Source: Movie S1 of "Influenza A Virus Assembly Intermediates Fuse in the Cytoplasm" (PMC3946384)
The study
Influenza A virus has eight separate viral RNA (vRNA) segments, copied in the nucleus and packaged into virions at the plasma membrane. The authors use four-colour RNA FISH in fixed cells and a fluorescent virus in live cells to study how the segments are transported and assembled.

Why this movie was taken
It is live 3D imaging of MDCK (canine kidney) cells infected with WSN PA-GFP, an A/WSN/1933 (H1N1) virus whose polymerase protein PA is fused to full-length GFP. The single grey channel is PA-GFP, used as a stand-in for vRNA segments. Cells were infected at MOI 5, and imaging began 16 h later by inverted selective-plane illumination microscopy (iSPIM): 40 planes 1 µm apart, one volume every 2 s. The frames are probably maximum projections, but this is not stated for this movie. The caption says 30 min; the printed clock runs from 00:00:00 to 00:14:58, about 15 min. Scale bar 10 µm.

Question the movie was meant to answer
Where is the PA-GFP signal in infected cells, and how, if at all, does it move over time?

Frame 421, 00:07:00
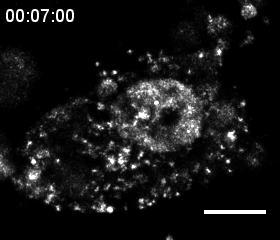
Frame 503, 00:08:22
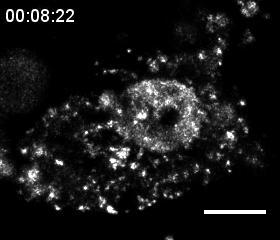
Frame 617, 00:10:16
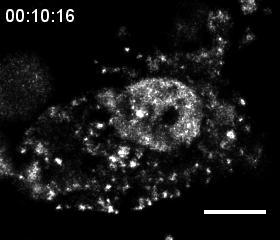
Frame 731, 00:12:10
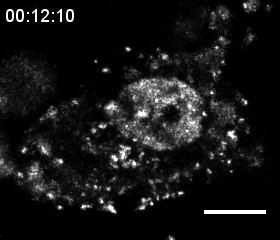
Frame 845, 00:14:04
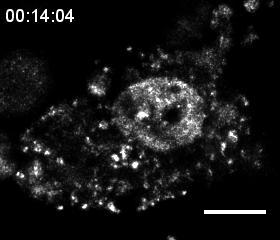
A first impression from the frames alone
An inward-moving vRNP carrier stops at a held punctum and the two stay together as an oriented doublet for more than 6 min. Seen: the bright punctum beside the largest edge cluster moves about 3.5 µm inward, roughly 0.14 µm/s in its steady phase. It reaches a dim punctum already held there by about 08:10. The merged spot is elongated and keeps its place and oblique long axis to 14:58, while most neighbours reshuffle. Known: reported microtubule runs are about ten times faster, and contacts between Rab11 carriers are a proposed route for bringing segments together. Inference: this may be a lasting capture site where different segments could meet, reached by inward rather than outward traffic. The persistent elongation suggests two docked carriers rather than full fusion.

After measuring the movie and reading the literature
Two virus-RNA spots meet and stay paired
In one influenza-infected cell, a bright spot of viral polymerase crept inward about 3.5 µm, met a dimmer parked spot, and the two stayed together as one elongated, parked object for almost seven minutes until the movie ended.

The deciding test, contact in three dimensions, cannot be run: the movie is apparently a projection, in one colour, and no Rab11, microtubule or second-segment label was imaged. What follows is one join, in one cell.

The event itself is real. A bright PA-GFP punctum beside the large edge cluster sits still until about 07:20, creeps, then runs inward at about 0.145 µm/s and reaches a dimmer, parked punctum at 08:05-08:10. Both are visible up to contact. The joined object is then followed for about 410 s to the end, within about 0.26 µm once nuclear drift is subtracted. It fits two spots about 0.6 µm apart on an axis near 35 degrees better than one spot or one ellipse.

Several measurements weaken the first reading. A stable tilted shape is not special: about 10 other held objects among 79 followed have one, and the mover was already elongated before contact. Brightness adds up in medians (8030 against 8245), but the mover varied between 4006 and 7040 and the held spot was fading, so the sum is a loose check. The pair lost about 26% of its signal afterwards, more than two other compact spots. The 'held' spot had been there only about 105 s. Staying parked is common: 46 of 79 followed spots do. The speed lies between the slow and active classes the paper quotes.

The best explanation is a carrier stopping against a stalled carrier and remaining tethered (about 60%). Overlap at different depths (about 20%) and one irregular fused body (about 15%) stay open. A capture site, or different RNA segments meeting, is untested; Fig 5 shows that some PA-GFP foci lack the probed RNA.

The source paper is about this class of event. It scores fusions in 9% and transient contacts in 69% of MDCK tracks, illustrates an outward-going focus, has MDCK tracks of at most 100 s, and draws two joined vesicles in its model. The nearest other paper opened reports Rab11A foci merging into already stalled foci; inward runs are also known, and fusing inclusions normally re-round. What is left as new is the long joint persistence of one pair. It did not repeat: of 22 candidate joins in this movie 3 lasted at least 240 s and only this one involves discrete spots, and 0 of 11 in the denser Movie S2 are convincing. It is a clear but single example of known behaviour.

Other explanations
1. Overlap in projection at different depths (about 20%). For: 40 planes apparently collapsed into one image. Against: the mover stops at the held spot and stays with it for about 400 s in the cell's frame; but both could be separately parked.

2. One fused, irregular body (about 15%). For: the mover was already elongated; similar stable shapes are common. Against: the two-lobed fit is better, and published inclusions re-round after fusion.

3. Held spot left and was replaced (about 3%). For: it was dimming before contact. Against: seen beside the mover at contact.

4. Imaging artefact (about 2%). Drift was measured and no frames repeat; clipping remains a caveat for lobe brightness.

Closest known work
All passages opened, papers not read in full.

Nearest: PMC6946661: Rab11A foci 'merge into or split from already-stalled foci'; influenza increases arrest. Same: a moving focus joining a stalled one. Differs: those examples are GFP-Rab11A, and no pair lifetime or shape was given in the passages.

PMC3946384 (source): same virus and event class; shorter tracks, single-spot fusion, outward example.

PMC6456594: fusion and fission of PA-GFP inclusions, which re-round; here two lobes remain.

PMC10695400: inclusions hop on and off microtubules and fuse or divide on the ER.

PMC8136845: coalescence and splitting of NP-Tc puncta.

PMC3120830: vRNPs run in both directions, mean about 1.45 µm/s, so inward runs are known.

Left as new: only one example with about 410 s of joint persistence after an inward approach.

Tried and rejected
'Most neighbours reshuffle' - narrowed: by linked tracks 24 of 83 bright spots at frame 503 last to the end, 21 of them with SD below 0.3 µm; by local following 46 of 79 hold still. 'Persistent elongation shows two docked carriers' - rejected as sufficient: about 10 other held objects share it. 'Unusually slow' - rejected against the paper's own speeds. 'Capture site' - rejected as unshown: one uncertain earlier arrival. Brightness-sum test: agrees in medians, too variable to be decisive; a box-flux version was too noisy. Search for repeats: 0 other discrete long-lived joins in the main movie, 0 of 11 in S2. Drift and repeated frames as the cause: excluded.

